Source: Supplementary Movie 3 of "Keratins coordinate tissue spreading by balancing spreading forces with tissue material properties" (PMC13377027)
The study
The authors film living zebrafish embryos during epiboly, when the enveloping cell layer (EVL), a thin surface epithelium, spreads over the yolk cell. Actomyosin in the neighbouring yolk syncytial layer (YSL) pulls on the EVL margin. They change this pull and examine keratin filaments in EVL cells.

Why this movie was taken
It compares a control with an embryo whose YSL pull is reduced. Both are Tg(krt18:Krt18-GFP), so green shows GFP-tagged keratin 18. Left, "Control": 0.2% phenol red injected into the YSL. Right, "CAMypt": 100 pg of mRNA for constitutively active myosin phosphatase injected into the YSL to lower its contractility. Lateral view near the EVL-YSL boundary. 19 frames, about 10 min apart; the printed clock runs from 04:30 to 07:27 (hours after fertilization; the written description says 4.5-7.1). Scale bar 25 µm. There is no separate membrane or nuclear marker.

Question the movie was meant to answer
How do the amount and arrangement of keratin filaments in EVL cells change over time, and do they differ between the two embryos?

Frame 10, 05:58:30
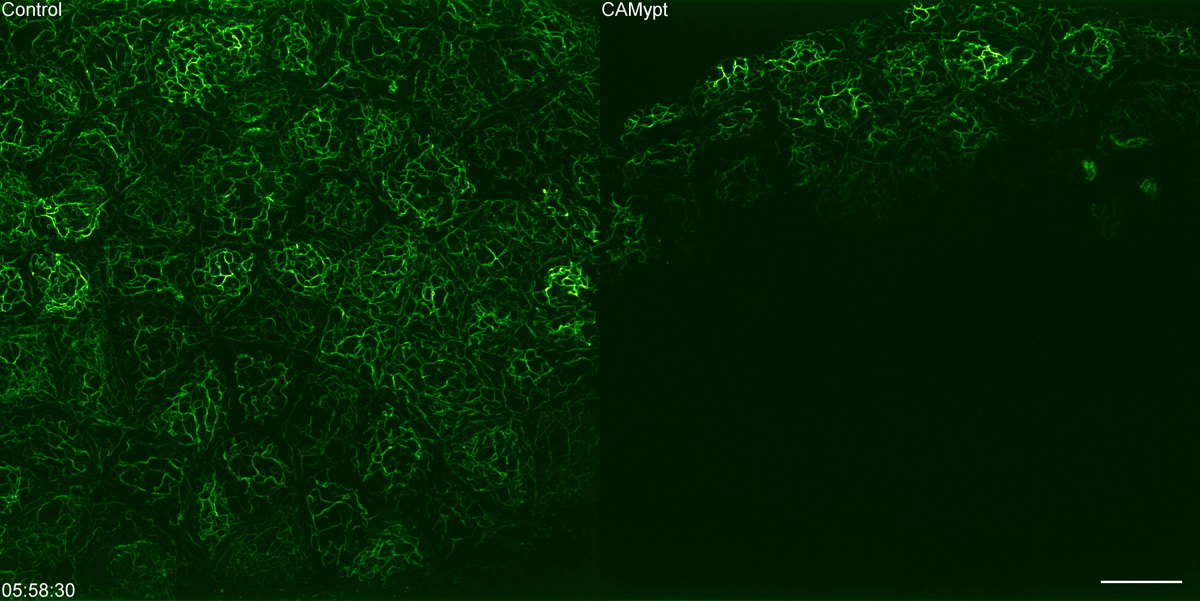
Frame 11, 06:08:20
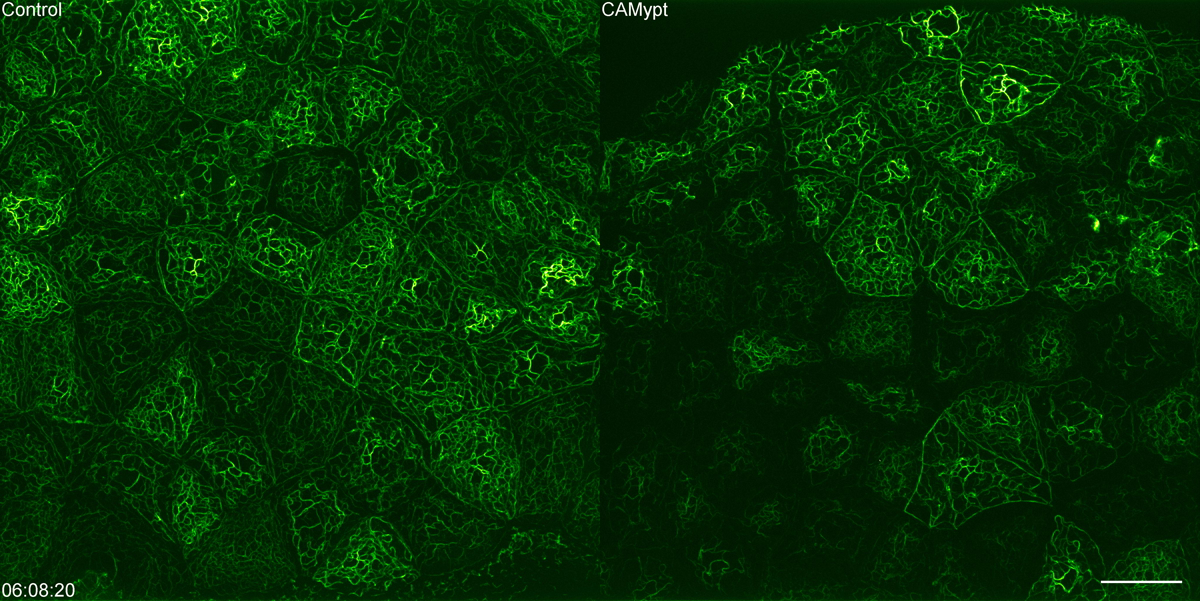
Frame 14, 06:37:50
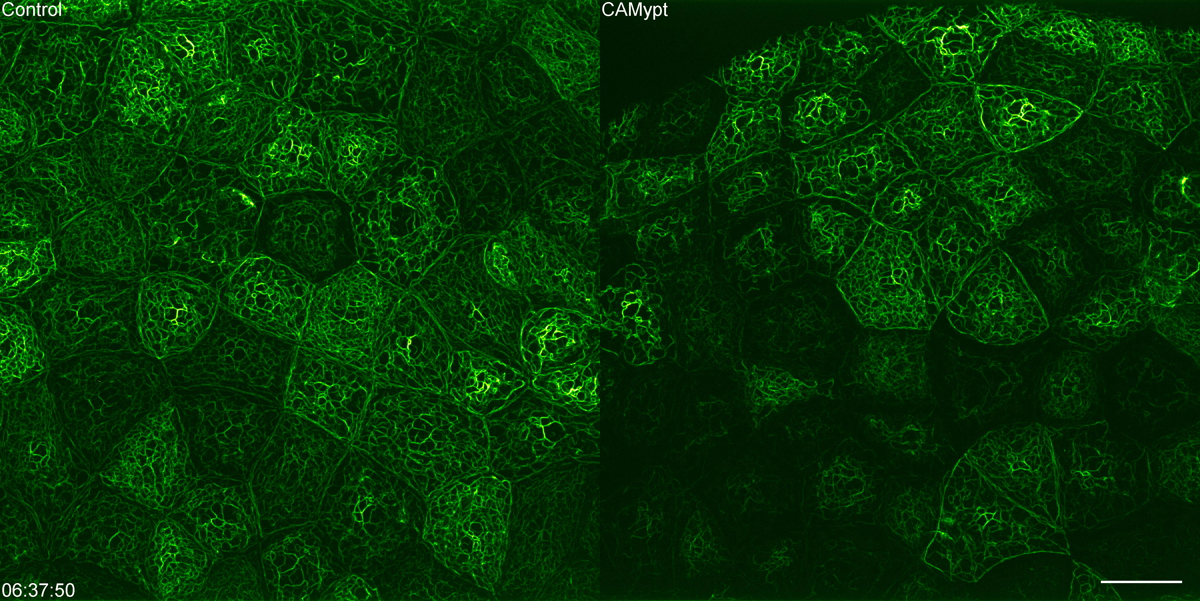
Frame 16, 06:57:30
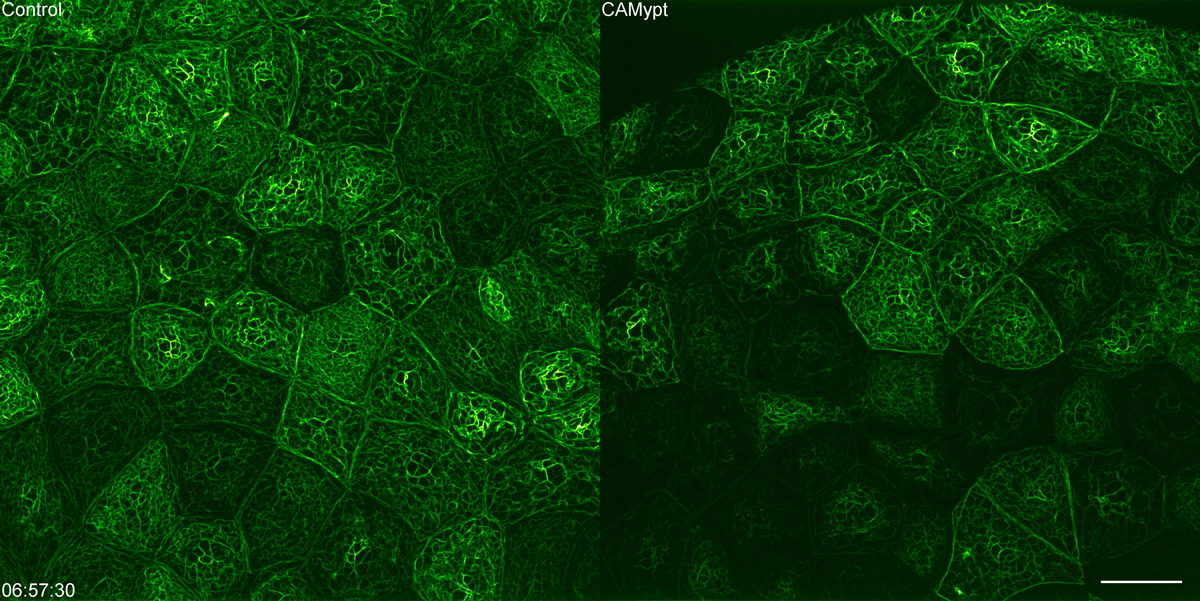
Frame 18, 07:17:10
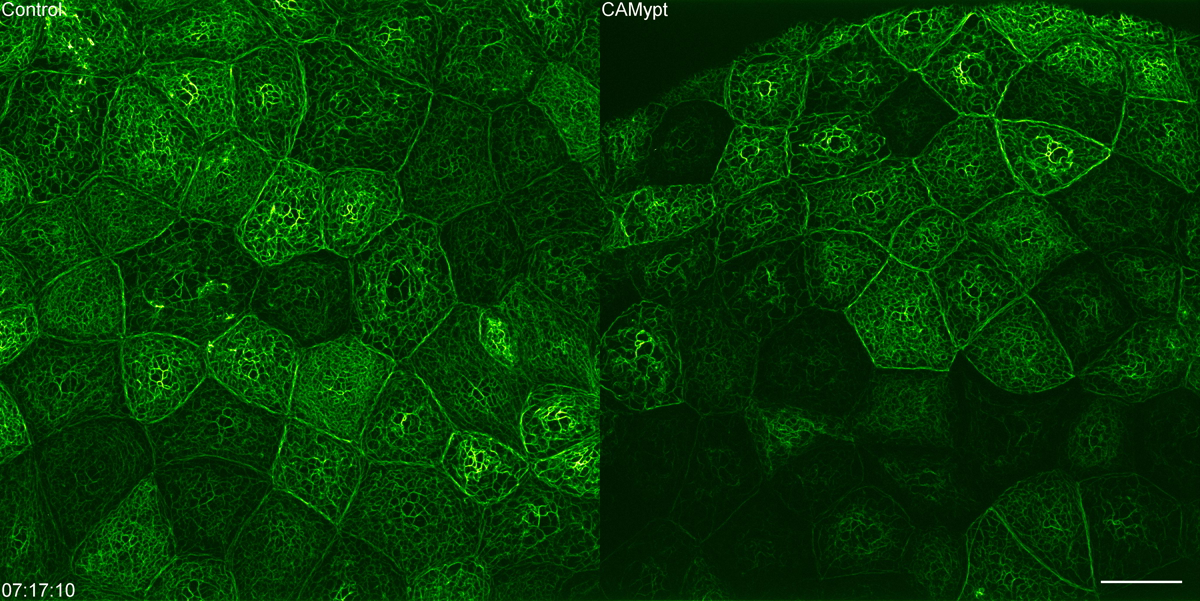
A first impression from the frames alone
Central star nodes predate visible rims and appear to last nearly two hours. Seen: a cross-like junction is recognisable from about 05:38, and the adjacent thick loop node by about 05:58. Matching nodes in the same relative arrangement remain to 07:27, while the mesh around them becomes finer and rims sharpen. The refocusing between 05:58 and 06:08 makes identity across that gap likely rather than certain. Inference: these are slow-turnover organising points that travel with the cell and might be tied to the nucleus, centrosome or apical cortex. This extends the half-hour persistence given in the notes and suggests mixed turnover within one network: stable nodes among remodelling filaments.

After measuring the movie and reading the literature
Some central keratin knots keep their shape
In one fish embryo, three of four keratin knots followed near the centres of spreading surface cells kept their shape for nearly two hours, but most other bright strands did not, and protein turnover was not measured.

What cannot be shown comes first. Turnover of keratin protein, attachment to nucleus, centrosome or cortex, and the exact delay between nodes and rims were not tested: there is no bleaching, no second marker and a refocus in the middle of the movie. The one general test, whether bright ridges keep their pattern better than nearby network, came out negative (21 ridges, p=0.14; only 6 still matched well at the end).

What is seen is narrower and firm. Keratin filaments form a network under the free surface of the enveloping layer. In the control embryo, three of four structures followed by hand kept a recognisable shape from 05:38 to 07:27. The cross and its neighbour with a loop are the best cases: continuous in every crop, with first-to-last matches of 0.50 and 0.69 against a 99% chance level of 0.43-0.46. They bridge the refocus with one clear best site each (0.52 and 0.55, runner-up 0.26). The third node scores 0.51, but a seed 8 pixels away lost it (0.26), so it is less certain. The fourth failed. Frames are not repeated and saturation is slight.

Meanwhile the network around the three nodes brightens after the refocus by about 17-41%, while the nodes stay level or dim slightly. Faint rims appear by eye at 05:48-05:58, after the cross, but become obvious only with the refocus.

Does it repeat? In Movie 1, two of five nodes remain recognisable for about three nominal hours, on a clock that looks uneven. Movie 7 gave nothing countable and Movie 5 was not tracked.

Are centres special? Central pattern outlasts a ring further out in 13 of 14 control and 11 of 12 CAMypt cells after ten minutes, but in only 10 of 14 and 8 of 12 after eighty (p=0.035 and 0.13). Only 6 of 14 and 4 of 12 centres stay well matched, and in 14 of 26 cells some ring patch lasts longer than the best central one. Coarse patterns also correlate better for optical reasons. Mixed turnover is therefore not established.

The source paper describes early apical filaments, densification and later junctional bundles, and Supp. Fig. 2A shows coarse bright centres, but nothing I read follows single nodes. The nearest opened work reports a stable perinuclear cage in cultured cells, and mouse embryos show a stable network with recovery at fixed sites. What remains new is modest: named branch points followed for nearly two hours in a spreading embryo.

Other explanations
1. Different nodes replace one another: about 3% for cross and loop (one dominant peak per step, continuous shape); about 15% for the triskel (0.26 from a nearby seed).
2. Refocus creates a false match: about 5%; peaks 0.40-0.55 against 0.26-0.27, same arrangement of nodes.
3. Fixed shape, but subunits exchange as fast as in the mesh: open, about 40%; bleached mouse Krt8-YFP dots recovered at their original sites.
4. No mixed turnover; mesh is as stable but is crowded, deformed and finer, so it matches worse: open, about 45%; supported by the negative ridge test and by well-kept ring patches in 14 of 26 cells.
5. Node-before-rim order is only focus or z range: open, about 40%.
6. Printed clock too long: description ends at 7.1 h, clock at 07:27; at most about a 12% change.
Rivals 3 and 4 overlap and neither can be excluded here.

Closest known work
Nearest opened: PMC4805305 (passages): A431 cells, almost no keratin movement under the nucleus, a stable perinuclear cage, assembly at the periphery. Same: stable centre, active periphery. Differs: cultured cells, basal plane, no node followed in an embryo.
PMC7067805 (opened, passages): keratinocytes, lowest keratin flow near the nucleus, highest at the periphery. Same trend, migrating cells.
PMC4355630 (opened, passages): live mouse Krt8-YFP blastocysts, filaments stably integrated, overall network stability, FRAP of border dots to 46% in 15 min. Closest embryo case; no central node followed in the passages read.
PMC13558057 (opened, passages): stretched MDCK domes form a dense central keratin node with thick radial bundles; basal, with nuclear escape and a changed rim. Similar shape, different setting.
PMC4379186 (opened, passages): keratin-cycle models, stabilised nuclear cage not included.
PMC7010626, PMC7535935: abstract openings only, not opened.
Left as new: individual central branch points recognisable for 108 min in 3 of 4 followed nodes of one spreading zebrafish embryo, and in 2 of 5 in Movie 1.

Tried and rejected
- Bright ridges vs neighbours (n=21): no difference, final p=0.14, steps p=0.41; 6 of 21 above 0.46.
- Grid tracking: brightness against final match rho 0.11 in control, -0.15 in CAMypt; contrast 0.31 and 0.16. Contrast biases correlation, so it is not a turnover test.
- Movie 7 control: across f36/f37 peaks 0.38-0.59 against 0.32-0.39; backward tracks broke at the f17/18 jump outside my search range, so no repeat is claimed. Its image jumps do not all match its clock gaps.
- Movie 1: uneven steps under an even clock; seeds 2-4 have many steps at 0.25-0.46, so not counted as clear.
- Movie 5: frame-to-frame correlation mostly below 0.2 before f17, node test not run.
- Rim timing: by eye only, no rim intensity measured.
- No calls remain for further tests.

